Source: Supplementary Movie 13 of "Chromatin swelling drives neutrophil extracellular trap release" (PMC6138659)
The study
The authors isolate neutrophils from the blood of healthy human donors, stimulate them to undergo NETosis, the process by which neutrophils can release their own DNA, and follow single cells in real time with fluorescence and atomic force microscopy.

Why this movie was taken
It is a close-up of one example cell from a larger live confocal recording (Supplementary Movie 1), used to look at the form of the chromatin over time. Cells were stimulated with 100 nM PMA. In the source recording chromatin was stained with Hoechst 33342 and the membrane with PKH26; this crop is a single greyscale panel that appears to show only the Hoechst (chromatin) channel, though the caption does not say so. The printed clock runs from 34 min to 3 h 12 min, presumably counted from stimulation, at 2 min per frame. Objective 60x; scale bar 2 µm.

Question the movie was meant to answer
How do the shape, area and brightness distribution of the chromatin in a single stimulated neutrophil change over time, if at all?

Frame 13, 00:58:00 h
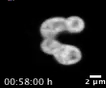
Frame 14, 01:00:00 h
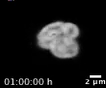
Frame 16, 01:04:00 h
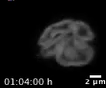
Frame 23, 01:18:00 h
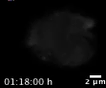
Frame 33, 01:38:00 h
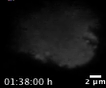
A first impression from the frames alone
Compact remnants appear where clefts between nuclear lobes used to be. Seen: the mouth of the C at 0:58 becomes a notch at 1:00, persists at 1:04 to 1:14, and continues as a notch or slit after release. One late group of clumps lies along this notch. A second group lies near the site of the other inter-lobe notch visible at 1:00 to 1:14; a speck is already there at 1:18. Inference: inter-lobe folds, where envelope and plasma membrane may be trapped together, could anchor or protect chromatin, so nuclear segmentation would leave a spatial memory in the trap. Identity cannot be tracked continuously through 1:16 to 1:28, and one further clump on the lower margin has no clear cleft parent.

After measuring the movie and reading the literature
Late DNA-stain specks sit on trapped membrane
In six bursting neutrophils from one recording, small bright specks of DNA-dye signal stay behind mainly where the torn cell's membrane remains, and only weakly where the clefts between nuclear lobes used to be.

The test that matters most came out mostly against the cleft claim. In six neutrophils of the source recording, the depth of the former outer clefts predicts speck position significantly in 1 of 6 cells, is negative in 2, and is not significant in the example cell (p=0.067 in the close-up, 0.10 in the source movie). Pooled, r is 0.20 (p=0.028), falling to 0.16 (p=0.07) without the example and to 0.11 (p=0.13) once membrane is accounted for. Experiments that would settle identity and mechanism, such as a second DNA dye, DNase, lamin stain and z-stacks, cannot be run here.

What is seen is still real. As the released chromatin cloud thins, compact specks remain on the right, lower-left and lower margins for tens of frames and gain contrast. They appear in the separately encoded source movie. Before rupture both clefts hold PKH26 membrane, and afterwards the membrane remains as an arc whose thick ends coincide with the two speck groups.

Across the six cells, specks follow this late membrane with r=0.55-0.83 in 6 of 6 (p<0.05 in 5 of 6; pooled 0.66, no rotation of 100,000 as high). One cell, B, fails a two-dimensional version (p=0.30).

Membrane patches trapped inside the cell give a second view. Chosen on the red channel alone, the brightest interior patch is unusually blue-bright late in 4 of 6 cells; D and F do not show it. It is clearly a dark spot in the chromatin earlier in 2 of 6 (B, E), partly in A and C, and not in D or F. In cell E, blue goes from 12 against 28 around it to 75 against 38 while red falls. Bleed-through would move the other way, and PKH26 vesicles outside one cell show no blue excess.

The best reading is residual Hoechst-stained material, probably DNA, stuck to trapped membrane. That it is DNA, and that membrane holds it, are inferences; Hoechst brightening on lipid (PMC10420284) remains possible. All six cells share one field and plane. An independent 3D movie ends before the chromatin clears.

The source paper prints these cells in Fig. 2d and states that lobed shape persists during early swelling; Figs 1, 2 and 6 and Supplementary Figs 4, 5 and 11 do not describe the specks' origin. The nearest opened paper is the source itself; the membrane link is what is left as new. One relevant paper could not be opened.

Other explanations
1. Clefts themselves set where chromatin stays. About 12%. For: good match by eye in the example; D positive. Against: 1 of 6 cells significant, 2 of 6 negative, nothing significant left after membrane. Clefts acting through trapped membrane remain possible; cleft-late membrane r is 0.17, p=0.03 in six cells, but 0.11, p=0.13 without the example.
2. PKH26 bleed-through. Under 5% for specks. Against: blue rises while red falls, grey is not proportional to red, outside PKH26 vesicles show median blue excess -1.3 to -0.5, maximum 2.6, at red up to 54 (one cell's vesicles). Chroma compression weakens the vesicle control. The faint continuous late arc may still be bleed-through.
3. Hoechst in lipid or granule matter, or autofluorescent dead-cell matter. About 18%. For: Hoechst 33342 brightens strongly on lipid at pH 6 or above (PMC10420284); signal appears in former dark patches. Against: outside vesicles stay dark, though thinner and bleached.
4. Compression or display artefact. Unlikely: specks last tens of frames and appear in separately encoded files.

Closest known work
Nearest opened: PMC6138659 (source). Same cells, lobed shape kept during early swelling, specks visible in Fig. 2d. Left as new: the specks' position on retained PKH26 membrane (6 cells) and the late brightening of interior membrane patches (4 of 6).
PMC10418979 (opened, keyword passages): NETosis stages with membrane stain, vesicle halo, shoot or cloud release; no link from lobes or membrane to residual DNA specks in those passages.
PMC5423591 (opened, keyword passages): live imaging by inducer; no residual specks in those passages.
PMC10420284 (opened, passages): Hoechst 33342 brightens on lipid; a possible explanation, not in neutrophils.
PMC7132277: could not be opened, so not checked. PMC8458647: search result only.

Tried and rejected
Cleft angle as an independent predictor: not significant after membrane. Linear bleed-through: rejected for specks. First six-cell run: boxes cut off cells; repeated uncut, where cell C went from r=0.32 to -0.14, so the cleft statistic is fragile. Fixed-position hole test: early contrast near zero in A-E (-0.07 to 0.02), so holes show only when the moving red patch is used. Interior test over six cells: failed in D and F. Red tracking in D unreliable in frames 31-49. Close-up angular tests: cleft p 0.067, 0.064 and 0.258 in the three cells; crops cut the lower edge of two. Cell F looked like a cleft-free control by eye but has shallow dents (3.2 px), so it is weak. Movie 8 ends too early to test.

